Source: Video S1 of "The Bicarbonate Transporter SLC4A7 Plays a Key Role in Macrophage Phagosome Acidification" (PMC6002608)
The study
The authors use human monocytic cell lines (THP-1, U937), differentiated into macrophage-like cells with PMA, to ask which solute carrier transporters matter for phagocytosis and how SLC4A7, a sodium bicarbonate co-transporter, might be involved.

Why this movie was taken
To follow the transporter in living cells during phagocytosis. PMA-differentiated THP-1 cells express SLC4A7 isoform 6 with an N-terminal GFP tag (green). They were given opsonised-type phagocytic cargo labelled with pHrodo (red, brighter as pH falls). The video title says dual-coloured beads (pHrodo plus a pH-insensitive bright blue dye); no blue is evident in the two frames checked, and the paper also used pHrodo-labelled heat-killed S. aureus, so the cargo is not fully certain. Laser-scanning confocal time-lapse, 37°C, 5% CO2. Single merged panel; 20 frames; frame interval not stated and no clock printed. Scale bar 10 µm.

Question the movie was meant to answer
Where in the cell is GFP-SLC4A7 during phagocytosis, and how does its position relate to that of the cargo over time?

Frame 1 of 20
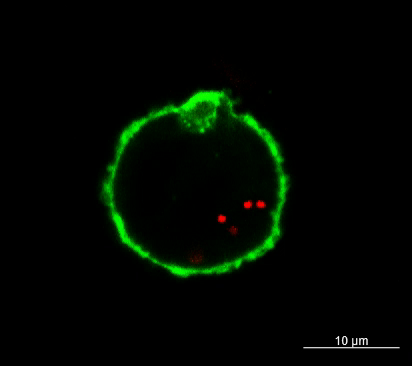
This macrophage-like THP-1 cell engulfs particles by wrapping plasma membrane around them and sealing it into a phagosome. In macrophages generally, the phagosome then fuses with endosomes and lysosomes while V-ATPases pump protons into it, and pHrodo on the cargo brightens as the pH falls. SLC4A7 carries sodium and bicarbonate into the cytosol and so can buffer cytosolic acid. The movie asks whether the transporter stays at the cell surface or travels with the cargo.

At the start, GFP-SLC4A7 sits overwhelmingly in the plasma membrane, outlining a rounded cell about 19 µm across with an uneven, probably ruffled edge. The cytoplasm is nearly empty of signal, apart from two faint puncta away from the cargo, perhaps endocytic or secretory vesicles carrying a little transporter. At one pole the membrane bulges into a transporter-rich cap over a pocket of small puncta. This could be a ruffle, a forming cup or endocytic traffic; no bright cargo lies in it, only a faint pHrodo haze just outside.

Uptake has already begun: three bright particles and two dimmer ones, most about 1 µm wide, lie inside the outline. The bright ones are probably in acidified phagosomes; the dim ones may be less acidic or out of focus. None has a visible GFP-SLC4A7 rim. Because SLC4 N-termini face the cytosol (PMC8478935), luminal acid should not be quenching the tag.

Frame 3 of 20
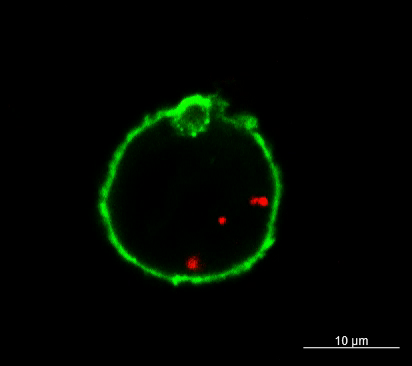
The internalised cargo keeps shifting inside the cell while GFP-SLC4A7 stays at the surface. None of the particles gains a transporter rim, even those within a micrometre or two of the plasma membrane. This fits phagosomes whose membrane holds little SLC4A7, either excluded at uptake or retrieved soon afterwards, though the movie began too late to tell which.

The particle near the cell edge opposite the cap brightens, while a dim one deeper inside disappears. One of the paired particles almost fades and then both are bright again, now nearly touching. Such reversible changes suggest phagosomes moving through the thin confocal plane, so the brightening cannot yet be read as acidification.

At the cap, the transporter-rich pocket persists as a rounded, dim-centred compartment about 4 µm across, edged with puncta and still without bright cargo. Beside it, the membrane gathers into a small knob, probably a ruffle, so this pole remains active.

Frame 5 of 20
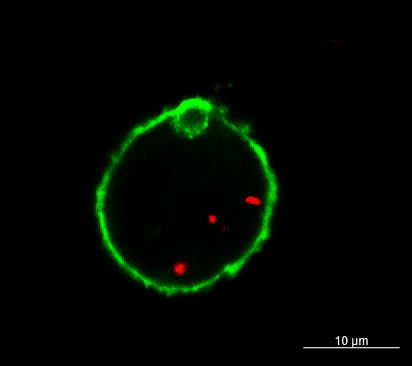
The phagosomes stay free of detectable GFP-SLC4A7 while the transporter remains at the surface, so residence inside the cell is not drawing it onto the cargo. The two touching particles near the membrane now form a short rod with no rim, so they may share a phagosome or simply lie in adjacent ones.

The dim particle beside the central one has returned, and the particle opposite the cap brightened sharply and then fell back. This supports movement through the focal plane over progressive acidification.

The macrophage is also reshaping: the edge opposite the cap moves out by about 0.9 µm while the cap draws in slightly, so the body lengthens by about 0.6 µm. The cell also shifts sideways, and the internal particles go the same way. The knob beside the cap flattens, as expected of a transient ruffle, and faint GFP puncta appear just outside, probably protrusion tips or shed membrane. The cargo-free pocket, by contrast, holds its size and its place under the cap. That favours a stable membrane fold or large vacuole over a quickly closing cup, though unlabelled contents cannot be excluded.

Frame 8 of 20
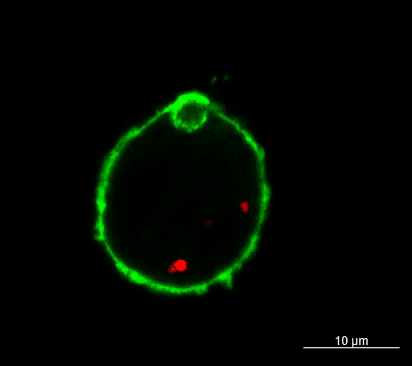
The macrophage keeps its internalised cargo and SLC4A7 in separate membranes while its cortex reshapes. The cell narrows slightly and tapers toward the cap, probably through actomyosin tension or a change in adhesion. The GFP puncta outside advance with the cap, which favours tethered protrusion tips over freely shed membrane.

The phagosomes continue to move without acquiring a GFP-SLC4A7 rim. The pair near the membrane changes orientation from frame to frame but stays together, as expected if they share a phagosome or are tethered. Opposite the cap, cargo almost vanishes and then returns brightly with a smaller companion, while the central particle dims. These opposite changes again fit movement through the focal plane better than a common pH shift.

The cargo-free pocket travels with the cap, and its GFP-SLC4A7 border becomes more continuous. Its persistent link to the cap suggests folded plasma membrane, though a sealed vacuole remains possible. It also shows that the imaging can detect transporter on a curved membrane inside the cell outline, making the bare phagosomes more convincing.

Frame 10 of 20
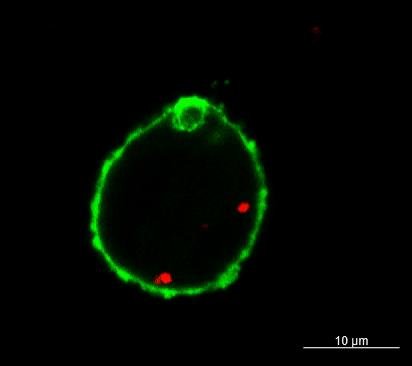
The macrophage carries cargo right up to its cortex, and SLC4A7 does not visibly spread around the phagosome's inner side. The particle opposite the cap and its small companion move about 2 µm over two successive steps, ending well under a micrometre from the plasma membrane. They keep their arrangement, which suggests a shared phagosome or tethered neighbours, probably moved by motors or cortical flow. Even there their inward face stays as dark as nearby cytoplasm, but the outer face can no longer be separated from the plasma membrane.

pHrodo cargo also appears briefly outside the cell, once several micrometres away and once much farther off. These are probably drifting particles, and they show that unengulfed cargo can be visible, so pHrodo signal alone does not prove acidification. The cargo near the side membrane brightens while the central particle vanishes and faintly returns, again compatible with focal movement.

The cap retracts by about half a micrometre and the outside puncta follow, strengthening the case for tethering. The pocket's lumen narrows slightly, and a faint GFP-SLC4A7 haze appears beside it, perhaps an out-of-focus fold or endocytic membrane. Elsewhere, a pointed protrusion broadens into a thick patch, probably a folding ruffle.

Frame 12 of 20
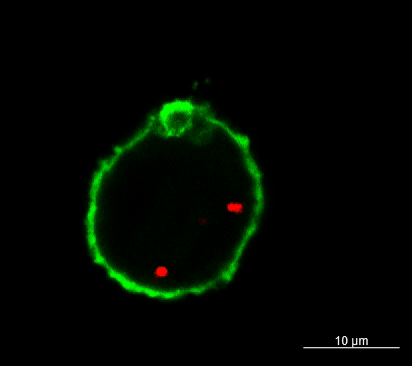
The macrophage redistributes its surface membrane while its cargo moves inward, and SLC4A7 stays with the surface. The phagosome opposite the cap, still beside the cortex one frame earlier, has retreated about 1 µm from it with no GFP-SLC4A7 rim. Motors on microtubules or actin could have pulled it: in J774 macrophages, phagosomes of about 1 µm move in both directions and depend more on actin than larger ones do (PMC5719076). Its companion fades, perhaps hidden or out of focus. The pair near the side membrane looks like one compact particle, then a rod again, which fits rotation of two joined particles.

The cap slides about 1.2 µm sideways, more than the cell body, and the outside puncta go the same way but further, nearly 2 µm. This fits tethered tips that swing as the cap moves. The faint haze beside the pocket has grown into a rounded area 2–3 µm wide that moves with the cap. It is therefore probably a second membrane fold or vacuole partly in focus, rather than scattered endocytic vesicles. It too lacks visible cargo. The thick patch elsewhere has shrunk to a small knob, as expected of a transient ruffle.

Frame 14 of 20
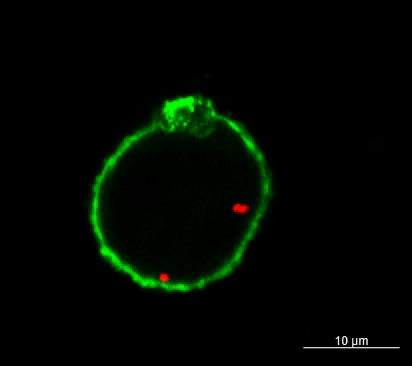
The macrophage brings a phagosome back to its cortex, and SLC4A7 still does not spread around the cargo. The phagosome opposite the cap moves about 1 µm outward in one step as the cortex there draws inward, then shifts along with the cortex, almost touching it. Its inward-facing side stays bare of GFP-SLC4A7; the outer side can no longer be separated from the plasma membrane. The inward move seen at frame 12 was therefore not sustained; opposing motors or cortical flow could explain this reversal. The rod near the side membrane largely moves with the cell.

The cell becomes slightly rounder and smoother: the last of the old patch flattens, and a separate knob nearer the cap swells, then flattens too. In the latest step, the pocket abruptly loses its clear ring and becomes a speckled, transporter-rich tangle, while the neighbouring rounded area gains a sharper border. The folds are probably crumpling, but the macrophage may also have shifted in depth, since the central cargo and most outside puncta fade too. No cargo appears there, so this is not evidence of uptake.

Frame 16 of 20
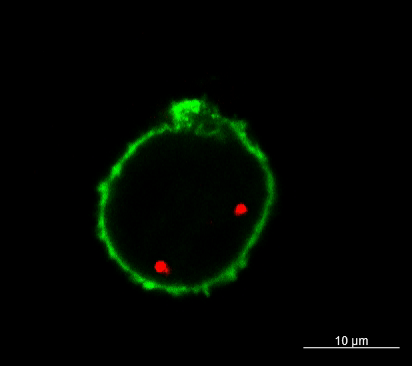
The macrophage draws a phagosome away from its cortex again, and the transporter stays behind. The phagosome opposite the cap moves about 1 µm inward, nearly all in the first step, while the nearby plasma membrane barely shifts, so the phagosome is not simply being carried by the cell edge. A short motor-driven run or a pull by actin flowing beneath the still membrane could do this, and the outward return by frame 14 shows such moves reverse. With its whole edge now clear of the plasma membrane, it has no detectable GFP-SLC4A7 rim. Its pHrodo signal enlarges and the small companion reappears, probably through refocusing, though acidification is not excluded. The pair near the side membrane changes from a rod to a compact shape, as if rotating.

The surface, smooth at frame 14, roughens into several small transporter-rich projections, probably ruffles or microvilli. The pocket stays compacted without its clear ring, and the neighbouring rounded area flattens to a thin, broken outline. This persistence supports folding, but the central cargo remains almost absent, so a shift in depth could still contribute.

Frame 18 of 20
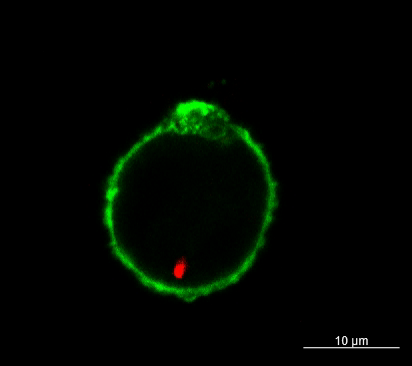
The macrophage moves its last in-focus phagosome along the cortex, and SLC4A7 still does not follow. The cargo opposite the cap first edges toward the membrane, then shifts nearly 2 µm sideways, further than the cell body, so active transport or local cortical flow probably contributes. Its companion swings steadily around it from the cortical to the inward side, strengthening the case for two particles tumbling in one phagosome or as tethered neighbours. Neither gains a GFP-SLC4A7 rim.

The side pair dims sharply as it moves, then vanishes. Loss of pHrodo could mean rising pH, but the other cargo stays bright and earlier cargo has repeatedly returned, so leaving the focal plane is likelier.

At the cap, the speckled tangle partly reopens, the neighbouring compartment regains a rounded border, and the outside puncta reappear. Crumpling may be reversing, but their joint return makes a depth shift likelier than I suggested at frame 16.

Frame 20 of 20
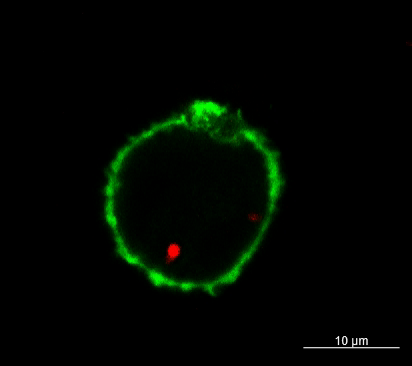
The macrophage pulls a phagosome away from its cortex once more, and SLC4A7 remains at the surface to the end. The phagosome opposite the cap travels nearly 2 µm, mostly inward and almost all in one step. The cortex beneath it draws in by about half a micrometre, so the gap between them widens by only about 1 µm. Cell movement therefore explains part of the shift, and motors or actin flow probably the rest. Its companion flips to the cortical side, as if the pair tumbles, and neither gains a GFP-SLC4A7 rim. Dim cargo reappears near the side membrane and brightens, probably the vanished pair; this supports focal loss over rising pH.

The cap slides about 1.3 µm sideways while the body hardly moves, opposite to its slide at frame 12, so this pole can shift both ways over the cell. The cell becomes more angular, with thicker cortical patches and a small spike, probably ruffling under uneven tension. The cap looks ragged and the outside puncta fade again, so folding and depth shifts remain entangled.

Overall, transporter and internalised cargo stay separate. This fits SLC4A7 importing bicarbonate across the plasma membrane to buffer the cytosol, perhaps supporting phagosome acidification indirectly, but pH is not measured here. Because cup closure was not captured, transient SLC4A7 on new phagosomes cannot be excluded.

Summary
A macrophage seals particles into phagosomes made from its plasma membrane, and in other work these acidify as V-ATPases pump in protons. SLC4A7 brings sodium and bicarbonate into the cytosol and can buffer acid there. In this THP-1 cell, cargo was already inside at frame 1, and GFP-SLC4A7 remained in the plasma membrane and cap-associated membranes through frame 20 (no clock is given). Phagosomes kept moving without a detectable transporter rim. One opposite the cap approached the cortex by frame 10, retreated by 12, returned by 13–14 and moved inward again by 16 and 20, probably through motors, actin flow and movement of the cell itself. Cargo brightness rose and fell reversibly, most likely through focal movement, so no acidification course can be read. The surface ruffled throughout, and a cargo-free pocket at the cap held a clear lumen through frame 13, then became a speckled tangle at 14 that partly reopened at 18; folding and depth shifts cannot be separated.

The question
GFP-SLC4A7 is at the plasma membrane and in a folded or vacuolar compartment at the cap, while internalised cargo lies in the transporter-poor interior. The two stay separate: no phagosome gains a detectable rim, most clearly at frames 5, 12, 16 and 20, where cargo is clear of the cortex and its surroundings are about as dark as cytoplasm at the same depth. At frames 10, 13 and 14, cargo nearly touches the membrane, so its outer side cannot be judged.

The movie answers partly. It is clear for cargo already inside this cell, but no cup closure is captured, so SLC4A7 could enter new phagosomes and be removed quickly. Weak signal below detection and effects of tagged overexpression also remain possible.

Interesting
1. The cap keeps a cargo-free, SLC4A7-rich pocket about 4 µm across (frames 1–13). It could be folded plasma membrane, a macropinosome or a cup around unlabelled or too weakly fluorescent contents. I am confident it persists but unsure what it is. Fluid-phase dextran, an extracellular membrane-impermeant dye and z-stacks would show whether it is open or sealed.

2. A phagosome repeatedly approaches and leaves the cortex (frames 10–20), sometimes moving further than the nearby membrane. Opposing microtubule motors or actin flow could drive this; in J774 macrophages, phagosomes of about 1 µm move in both directions and depend more on actin than larger ones do (PMC5719076). The movement is clear, the cause is not. Fast 3D tracking with labelled microtubules and actin, comparing actin disruption with nocodazole or dynein inhibition, would test it.

3. The cytoplasm holds almost no GFP-SLC4A7 away from the cap, although surface membrane keeps ruffling. Only a very dim background and a few faint puncta, apart from the cargo, show there (clearest at frames 1–6). In kidney epithelial cells, about a third of surface SLC4A7 is endocytosed within an hour while total protein lasts more than a day (PMC5943355), so the puncta could be recycling vesicles. Confidence is moderate, since they are near the detection limit. FRAP, surface-labelled pulse-chase and endogenous tagging would distinguish anchoring from fast recycling.

